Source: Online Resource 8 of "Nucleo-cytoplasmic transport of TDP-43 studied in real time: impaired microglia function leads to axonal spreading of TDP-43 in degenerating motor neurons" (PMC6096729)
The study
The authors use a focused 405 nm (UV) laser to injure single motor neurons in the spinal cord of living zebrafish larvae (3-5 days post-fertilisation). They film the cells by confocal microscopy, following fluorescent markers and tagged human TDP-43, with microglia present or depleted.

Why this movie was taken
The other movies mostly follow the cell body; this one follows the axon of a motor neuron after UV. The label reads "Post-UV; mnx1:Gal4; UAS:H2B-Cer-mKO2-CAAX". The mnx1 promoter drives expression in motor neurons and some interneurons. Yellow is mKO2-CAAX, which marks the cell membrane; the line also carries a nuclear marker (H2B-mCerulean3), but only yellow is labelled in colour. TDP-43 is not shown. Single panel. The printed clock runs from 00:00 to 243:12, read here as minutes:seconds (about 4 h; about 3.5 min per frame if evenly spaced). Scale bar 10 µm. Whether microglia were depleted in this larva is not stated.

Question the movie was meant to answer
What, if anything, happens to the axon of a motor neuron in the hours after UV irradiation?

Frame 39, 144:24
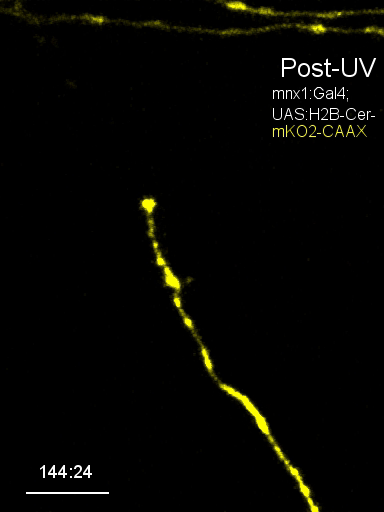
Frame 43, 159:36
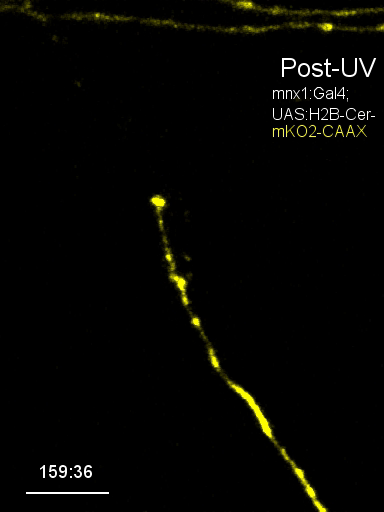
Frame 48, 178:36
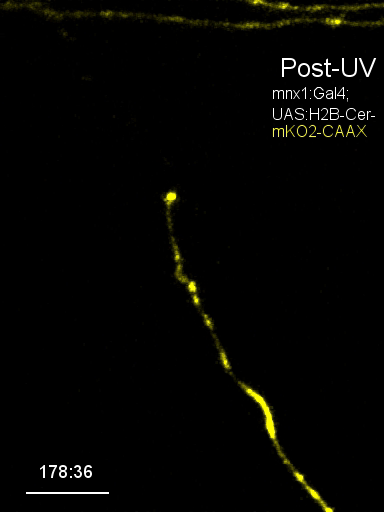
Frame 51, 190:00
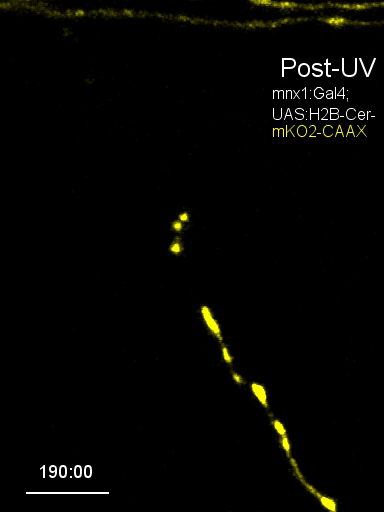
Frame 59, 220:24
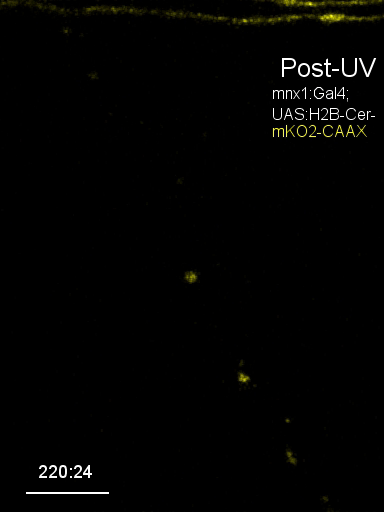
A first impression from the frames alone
The axon refills its thin necks one frame before it collapses. Seen: after more than an hour of thinning, the dim stretches brighten and fill out at 186:12, while cord neurites do not brighten and a small gap opens near the kink. Within 3.8 minutes the shaft is in pieces or beads. Inference: ion and water entry, loss of the membrane-cytoskeleton link, or internal membrane reaching the surface could fill the necks. A membrane marker should not gain total signal from swelling alone, so membrane inflow from outside the field, less display clipping as membrane spreads out of saturated beads, or a local focus change must be considered. A pre-collapse filling phase could mark the commitment point.

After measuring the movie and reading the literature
Dying nerve fibre brightens briefly before breaking up
After fading for over an hour, one cut-off nerve fibre regained membrane signal in its thin stretches for a single picture and then broke up, but a milder brightening earlier in the same fibre was followed by about two more hours of survival, so brightening does not by itself announce collapse.

What cannot be tested comes first. There is one membrane marker, one axon, one collapse, no raw stack and 3.8 min between frames. Water entry, membrane inflow and a local depth change therefore cannot be separated.

The observation itself is real. After about 90 min of fading, the shaft regains about 20% of its signal at 186:12 and its dimmest quarter doubles, 7-10 robust SD outside the ordinary frame-to-frame steps. A fit allowing for clipped pixels gives the same rise. Cord neurites, printed text and dark background do not brighten. One frame later the shaft has firm gaps. Collapse was preceded by brightening in 1 of 1 cases.

'Refilling' is more than the pixels show. The necks are brighter, but their normalised profile is unchanged, so a larger calibre is not seen. The rise is not uniform: the thick segment does not gain, and two of six row windows lose signal. A small gap near the kink may already be open at frame 50, but this depends on the criterion, so order within the interval is unknown.

'Commitment point' is not supported. At 53-57 min, just after the proximal shaft separates, the beaded axon brightens in a similar but milder way, then holds its signal until about 91 min and remains until 186 min. Brightening was thus followed at once by collapse in 1 of 2 events. The cord fluctuates too much around that time to be a strong control for the first event.

I first read both events as membrane flowing back after a break. Counting weakens this: only 1 of 4 firm gap steps, or 2 of 6 including doubtful ones, is followed by a rise. The axon shortens at the second event but not the first, and the gain has no gradient from the field edge. Redistribution of membrane remains my leading reading at about 35%, barely ahead of a projection or depth effect at about 30%; both are inference.

The source paper reports beading and fragmentation only, and its axon plots concern TDP-43. No other movie opened can test a repeat. The nearest opened paper describes thinning, swelling and bursting of single cultured axons after calcium entry; larval zebrafish axons bead and fragment within minutes. What is left as new is a one-frame return of membrane signal to thin stretches in one axon. Imaging every few seconds with membrane and cytosolic markers and raw stacks would decide whether it is biology or optics.

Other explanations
1. Projection, clipping or a local z/focus change as the axon moves, about 30%. For: if this is a maximum projection (not stated for this movie), total signal is not conserved when thick beads spread; the axon moves; it explains a rise in total. Against: cord does not brighten, neck profile shape unchanged, declipped estimate agrees; the cord is far from the axon and cannot exclude focus or tilt local to it. 2. Swelling by ion/water entry (first reader), about 20%. For: late Ca2+ entry precedes thinning, enlarging swellings and fragmentation in cultured axons. Against: swelling alone adds no membrane dye; no calibre gain resolved. 3. Marker photophysics, or internal membrane reaching the surface, about 10%; no data. 4. Other or combined, about 5%. Global gain or display change is excluded.

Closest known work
Nearest opened: PMC8612704 (passages), single injured cultured axons: late Ca2+ peak, thinning with small swellings, swellings enlarge and burst, then fragments. Same: thinning then rapid break-up. Left as new here: return of membrane signal to thin stretches for one frame, in vivo, in one axon. PMC3780720 (passages): larval zebrafish axons bead, then fragment, sometimes synchronously within 2 min, distal end first; cytosolic GFP, no re-brightening in passages read. PMC7508847 (passages): spheroids grow and rupture before collapse; beads, not necks. PMC11581001 (passages): spheroid shrinkage, breakdown or uniform disappearance in zebrafish; not shaft signal. PMC7677840 (passages): membrane-GFP axons bead but fragment later than cytosolic-GFP axons. PMC11706780 (abstract only): membrane mechanics set axon pearling.

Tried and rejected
Global gain or display change; clipping as sole cause (declipped +21%); axon-wide sharpening or blur (profile shape unchanged); drift (3.1 px at frame 50 versus 2.9 px at frame 41 without brightening); repeated frames. My own first account, recoil after a break, was weakened: no shortening at frames 14-16, 1 of 4 firm gap steps (2 of 6 with doubtful ones) followed by a rise. Simple inflow from the field edge: no gradient. The cord is a poor control for the first event because its signal swings by up to 0.65 ln in frames 17-26; it is steady (within 0.17 ln) in frames 43-51. TDP-43 movie as a repeat: different marker. Literature: seven topical searches and one title search, no report of neck re-brightening seen; weak evidence of absence.

